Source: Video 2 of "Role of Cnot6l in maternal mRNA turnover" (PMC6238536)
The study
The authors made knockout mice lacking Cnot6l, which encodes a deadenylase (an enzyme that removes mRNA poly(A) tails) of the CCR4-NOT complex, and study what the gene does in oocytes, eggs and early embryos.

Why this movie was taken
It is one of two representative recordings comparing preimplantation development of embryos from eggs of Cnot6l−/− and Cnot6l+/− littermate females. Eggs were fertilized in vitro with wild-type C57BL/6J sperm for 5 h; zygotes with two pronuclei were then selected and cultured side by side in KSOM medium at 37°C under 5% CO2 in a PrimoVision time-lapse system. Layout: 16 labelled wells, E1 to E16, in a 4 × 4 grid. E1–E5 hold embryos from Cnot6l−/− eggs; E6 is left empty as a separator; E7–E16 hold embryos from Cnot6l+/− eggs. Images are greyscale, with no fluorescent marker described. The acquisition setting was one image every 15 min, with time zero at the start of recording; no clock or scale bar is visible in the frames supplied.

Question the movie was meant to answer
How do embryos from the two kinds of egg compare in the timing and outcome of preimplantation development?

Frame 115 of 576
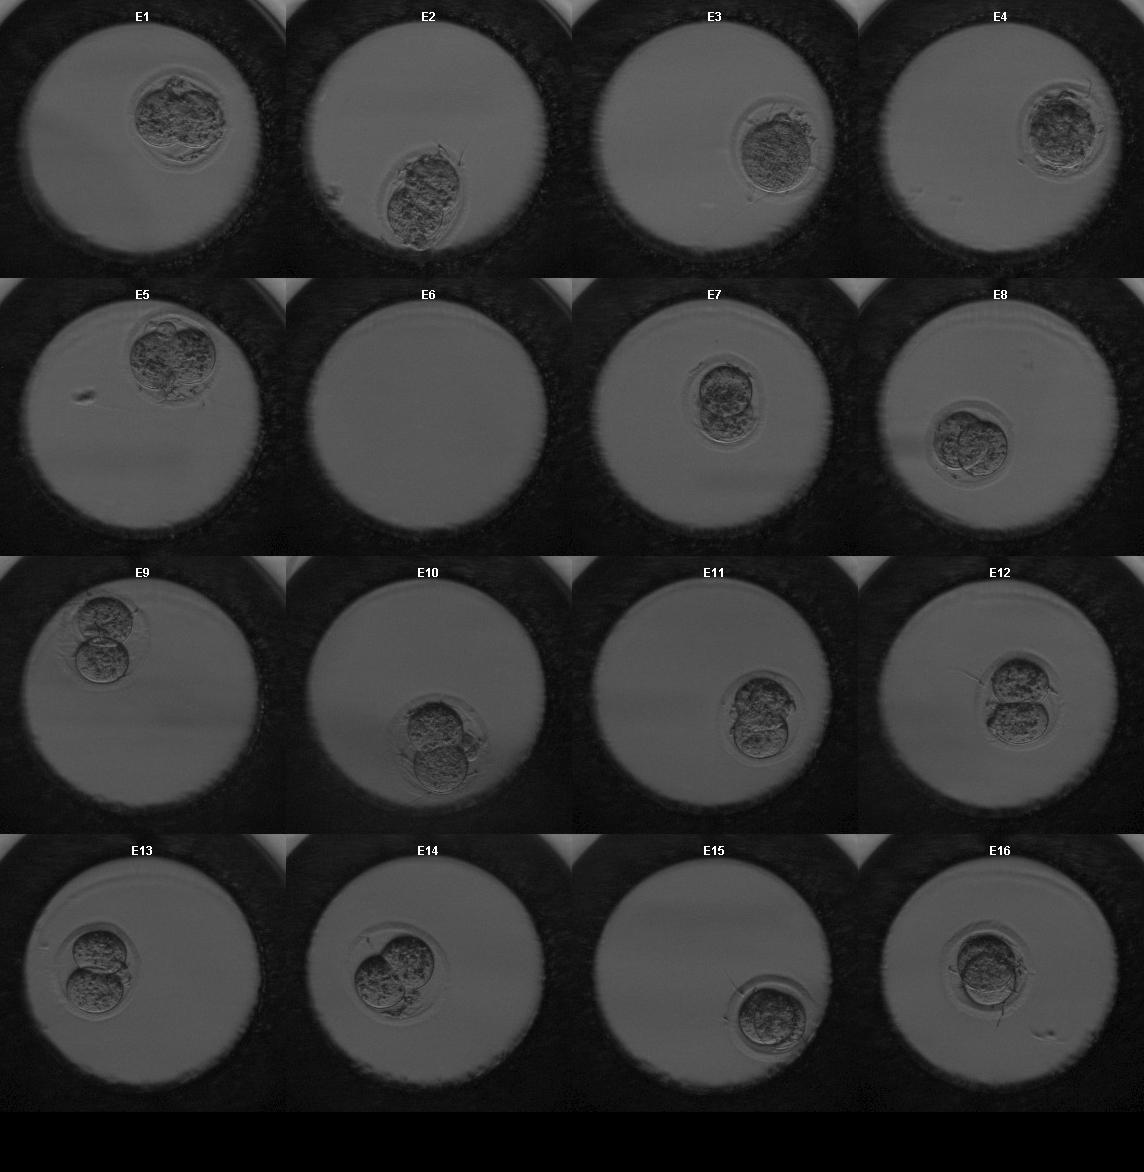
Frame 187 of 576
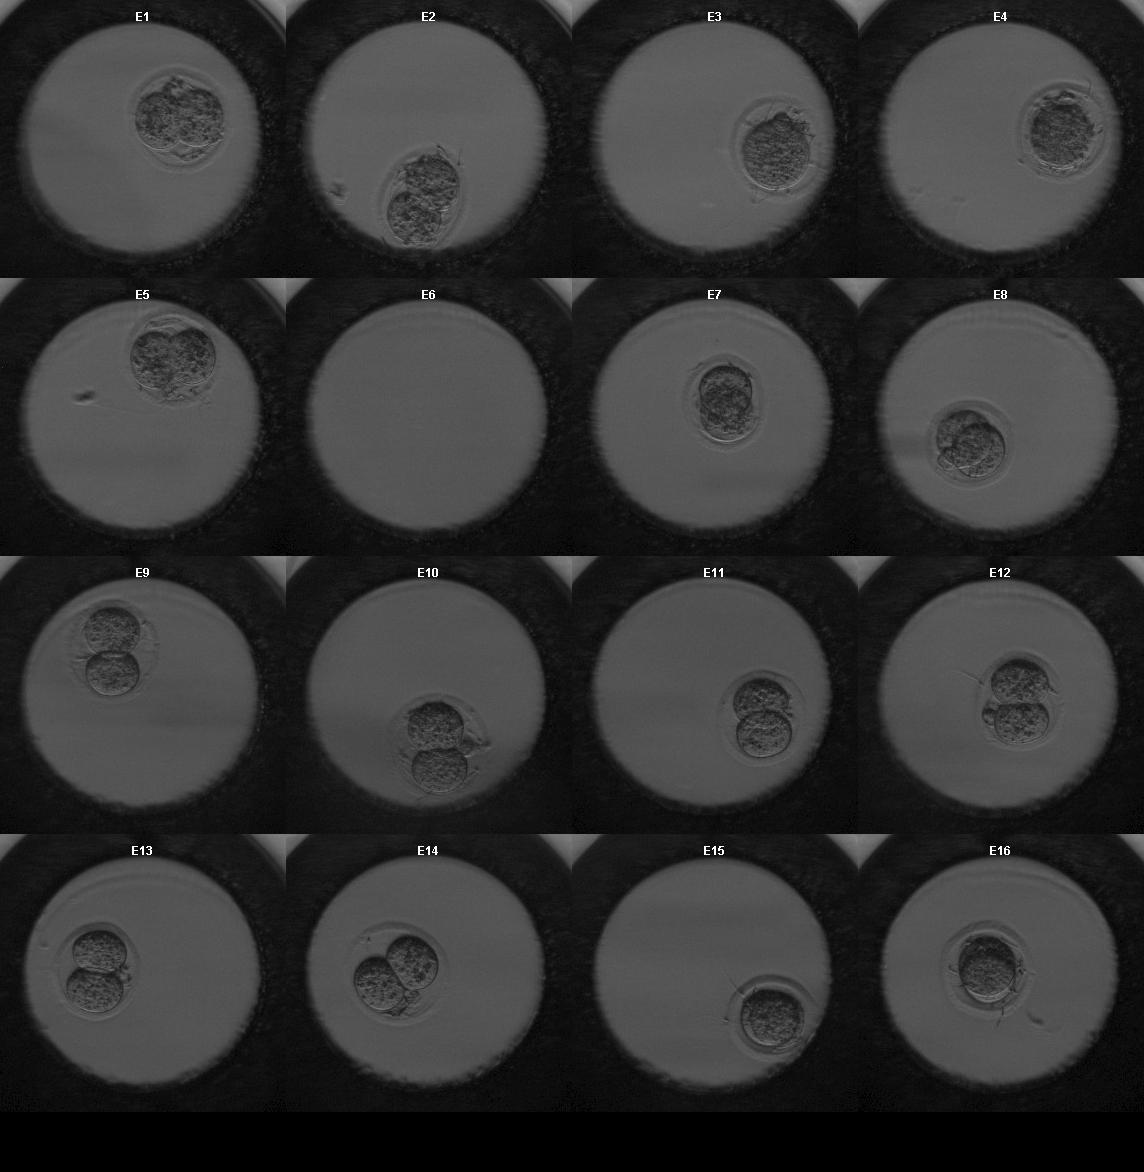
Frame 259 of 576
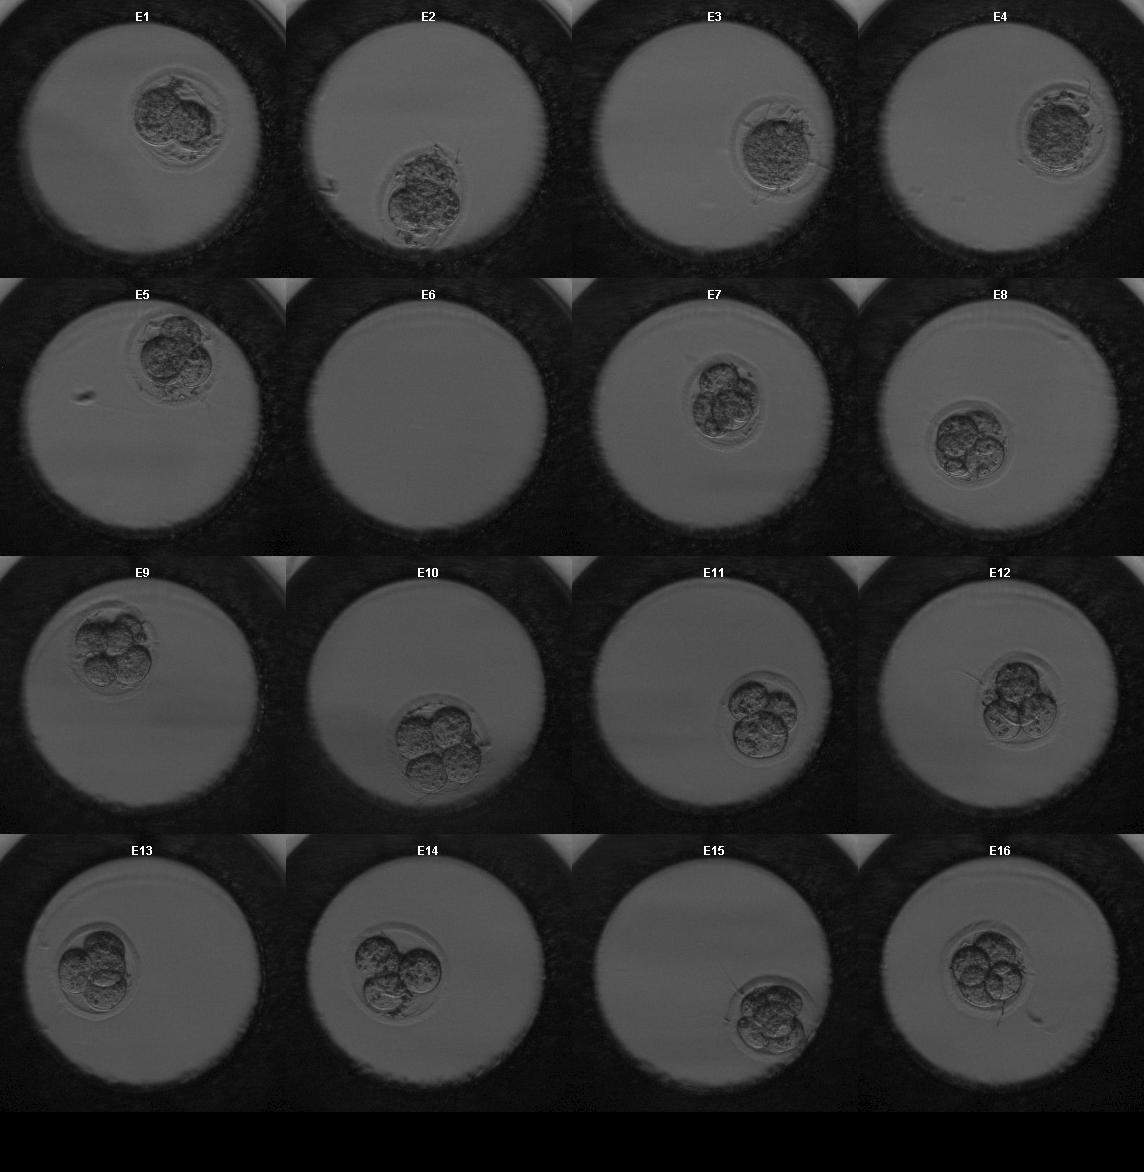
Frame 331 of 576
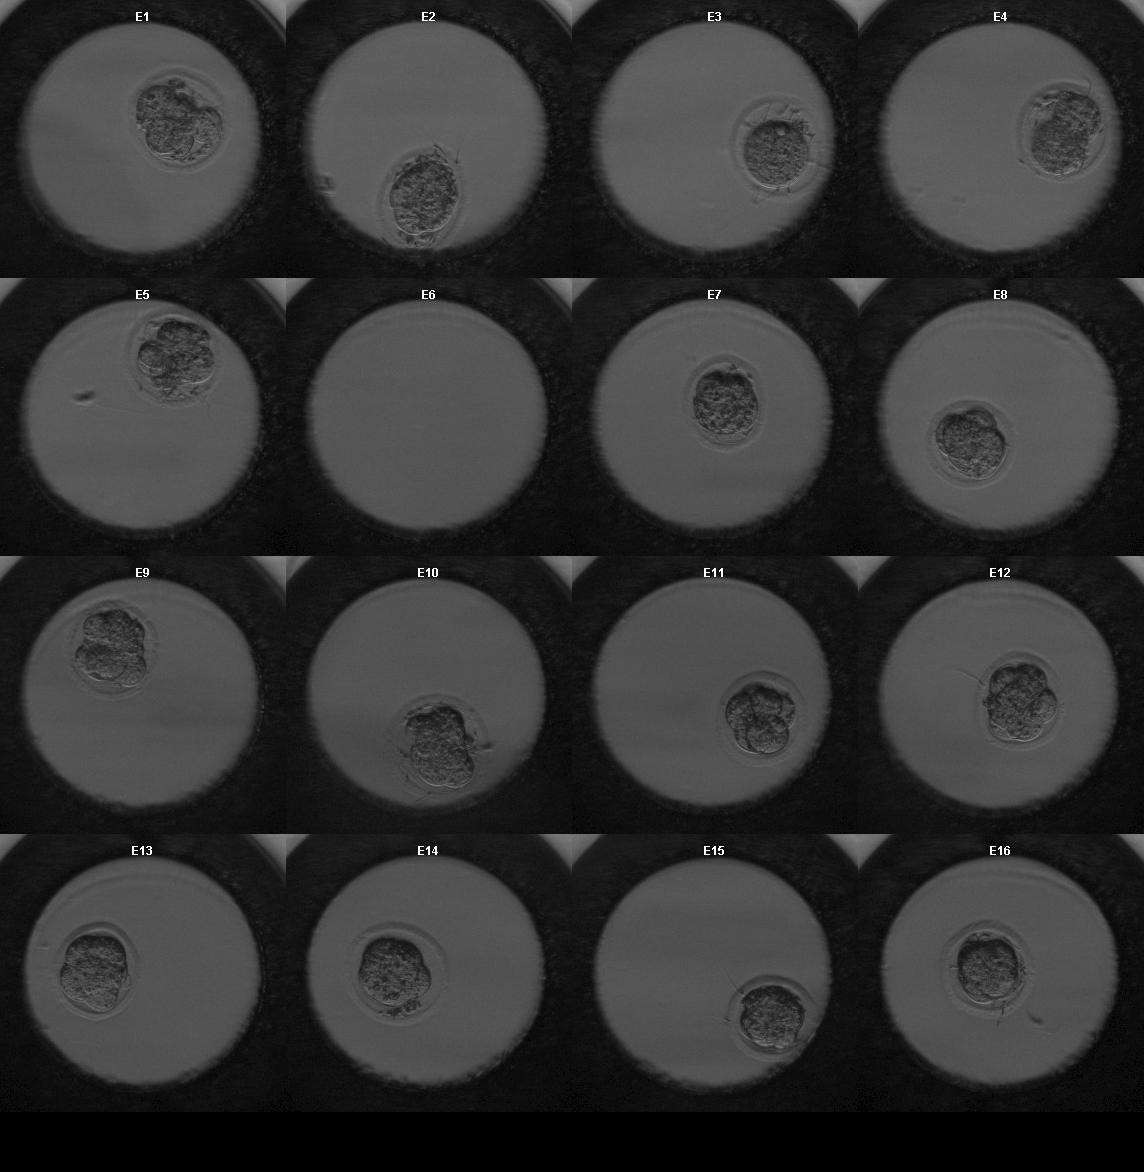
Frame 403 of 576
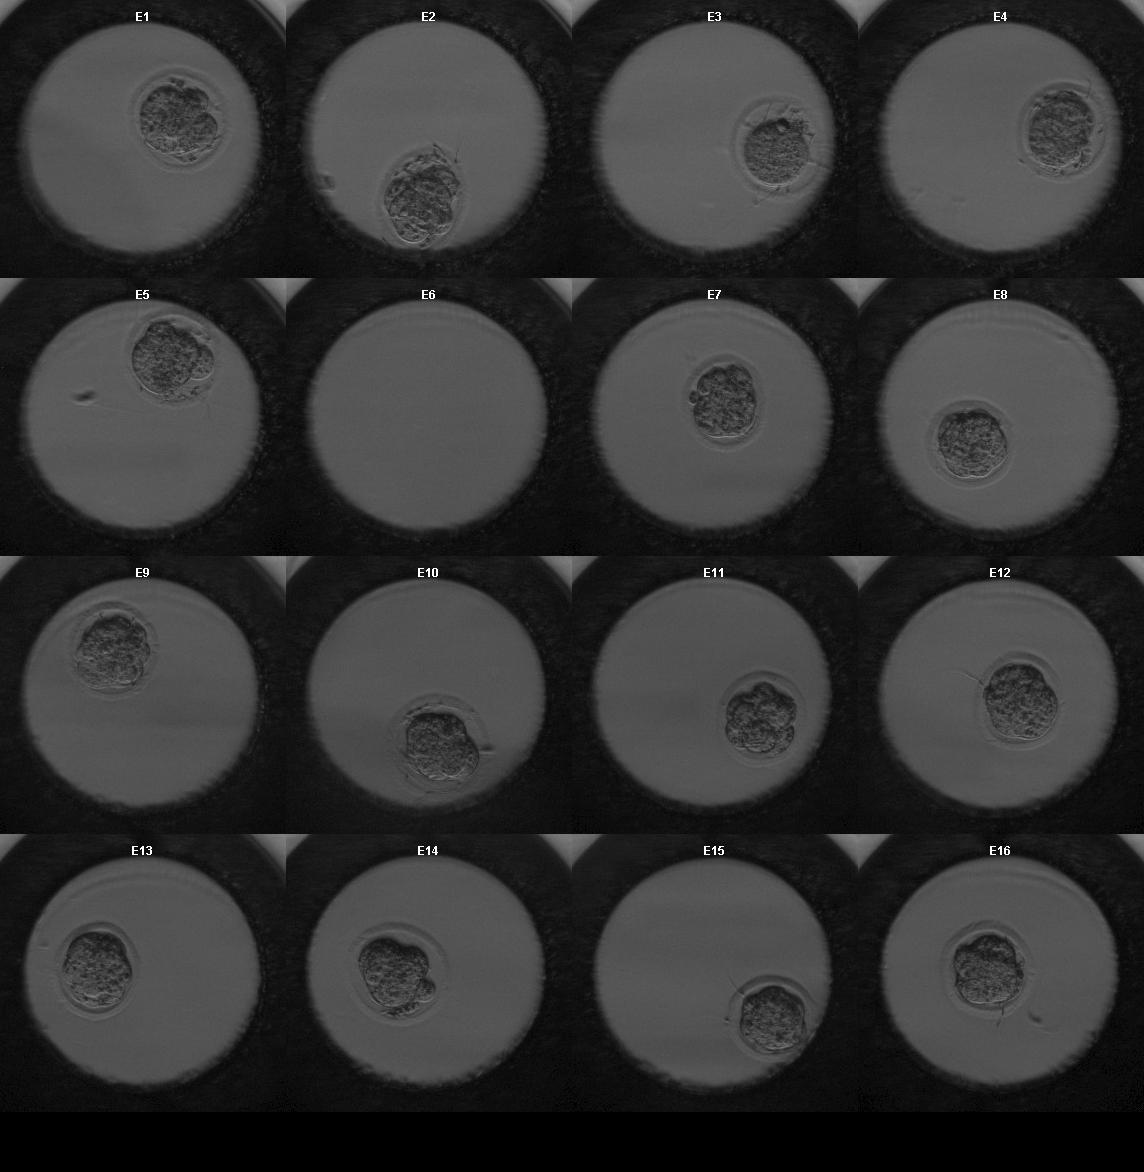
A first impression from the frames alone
A zygote that skipped first cleavage divided evenly about 55 h late, then its two cells flattened together as other embryos compacted. Frames: E4 draws back from its zona and changes shape near 17.5 h, within the first-cleavage window, but forms no daughters. It splits into two similar cells near 73 h. By about 100 h no boundary is visible between them, and from about 106 h they round apart into unequal masses. Established knowledge: compaction in mouse embryos can proceed partly independently of cell number. Inference: the 17.5 h event may have been a mitosis with failed cytokinesis, leaving a binucleate or tetraploid cell whose cycle continued. The 73 h split would then be a later mitosis, and the flattening would be compaction by developmental time. The notes call this delay or late cytokinesis and do not consider a continuing nuclear cycle.

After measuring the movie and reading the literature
One embryo's first visible split came at 73 hours
One of eleven embryos from eggs lacking Cnot6l stirred at the normal time of first division but showed no daughter cells, became two fairly similar cells only at 73 hours, and those cells flattened together for about ten hours before rounding up and degenerating.

What cannot be tested comes first. The film has no nuclear or membrane label, and E4 is too granular to show nuclei, so failed cytokinesis, ploidy and compaction remain inferences from shape. The full sequence was seen in 1 of 11 embryos from Cnot6l-/- eggs.

What is seen is solid. E4 draws back from its zona at 17.5 h, relaxes without daughters, and is lobed and clefted at 21-26 h. Dividing siblings are active in the same window; E3, which never cleaves, is not. E4 then barely changes from 43 to 70 h: maximum 324 changing pixels, against 2,094 or more in every dividing sibling. At 73 h it becomes two cells between consecutive frames, with median area ratio 0.78. Their shared outline smooths from solidity 0.93 to 0.97, the boundary is gone at about 95-101 h, and the cells then round apart; one turns dark and no blastocyst forms.

A failed first cytokinesis followed by one very long cycle is the best reading, at about even odds. The first reader's continuing nuclear clock came out against: E4 shows no burst when siblings divide a second time, whereas myosin-deficient embryos that fail cytokinesis show repeated attempts every 10-20 h.

Two checks lowered my confidence. Heterozygous E15 also looks like one body until 48 h, then resolves into four cells. Averaging frames shows an inner contour there early on, and in overlapping pairs E7 and E16, but never in E4. The contour fades later in E15, so a tightly stacked pair in E4 is unlikely rather than excluded. In Video 1, knockout E1 passes through a similar lumpy phase and emerges as two cells.

The compaction claim also weakens. Nine of ten heterozygous embryos and all three cleaving knockout siblings were smooth by about frame 370, while E4 smoothed at 374-404. Only E1 is close. Two-cell embryos here also flatten during a cycle and separate again, so flattening before a division attempt explains E4 at least as well.

The source passages, Fig 2C and review passages report delay and lower blastocyst yield, not this event. The nearest paper opened, on Myh9/Myh10 mutants, already shows failed cytokinesis with development continuing at low cell number. What is left is one unlabelled example in a new genotype, with no demonstrated link to Cnot6l. Nuclear counts in Cnot6l-/- zygotes that look one-celled after 24 h would settle it.

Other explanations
(a) Late first mitosis, the early events being contraction and fragmentation (about 20%). For: V1 KO E2 first contracts strongly at 73-75 h. Against: E4's early burst coincides with siblings' divisions and E3 has none.
(b) Hidden two-cell embryo stacked along the optical axis, 73 h being a reorientation (about 15%; raised after checking). For: HET E15 looks like one body from about frame 64 to 194, then yields four cells, and KO V1 E1 goes through a lumpy phase like E4's and emerges as two cells. E4's two flattened cells at 380-405 cover 3,415 px, about the same as the single body at 110-286 (3,315-3,330), so area does not exclude this. Against: no inner contour in E4, separation within 15 min.
(c) Silent mitoses continuing on time (about 10%). For: 73 h falls within third-division activity at 69-77 h in E7, E8, E12 and E16. Against: no shape activity at 27-70 h; in Myh9/Myh10 single-celled embryos repeated attempts every 10-20 h are visible.
(d) Flattening is not compaction. For: two-cell KO E1 rises from solidity 0.88 to 0.94, and arrested V1 E4 nearly merges at frames 294-310 and 422-438, then separates. Against: E4's boundary vanishes more completely.
(e) Other, including degeneration throughout (about 5%). Drift or splicing: zona stays in place and empty E6 is near zero (maximum 3).

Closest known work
Nearest, opened in passages: PMC8096435. Maternal-zygotic Myh9/Myh10 mouse embryos fail cytokinesis, have longer cycles, average 2.9 cells at blastocyst stage (sometimes one), and morphogenesis carries on independently of cell number. Same: missed cytokinesis, long cycles, few cells. Different: contractility mutants, many embryos, nuclear and polarity stains, lumen formation. Left as new: a single unlabelled Cnot6l-/- example, with a two-day pause.
PMC9356443 (opened, one passage): human reverse cleavage, defined as blastomere fusion and failed cytokinesis.
PMC6238536 (source, opened).
Search abstracts only, not opened: PMC9259851 (zygotic cleavage failure; BTG4, CHEK1, TRIP13), PMC13077089 (Thap1, delayed 1- to 2-cell), PMC12800424 (ploidy-to-volume imbalance, cytokinesis failure).

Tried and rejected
Withdrawn from the first draft: the plain '0 of 19 heterozygous' contrast. Close viewing shows visible two-cell outlines in 18 of 19; main E15 looked single and needed averaging. A Fisher test run on a looser KO grouping (3 or 4 of 11 against 0 of 19; p = 0.04 or 0.01) is post hoc, pools unlike events, and is not used.
Failed or weak measurements: a check returned nothing; first E4 segmentation lost the outline; outlines leak in V1 E1 and V1 E4 and HET E15, so those were judged by eye. E4's own area falls only to 0.88-0.93 of its starting value, close to HET two-cell E7 (0.87), so it does not discriminate. E4 eccentricity differs between masks (0.17-0.28; 0.33-0.44) and was dropped as evidence. The averaging crop missed most of E3, and an E2 crop missed. Sibling smoothing times are by eye.

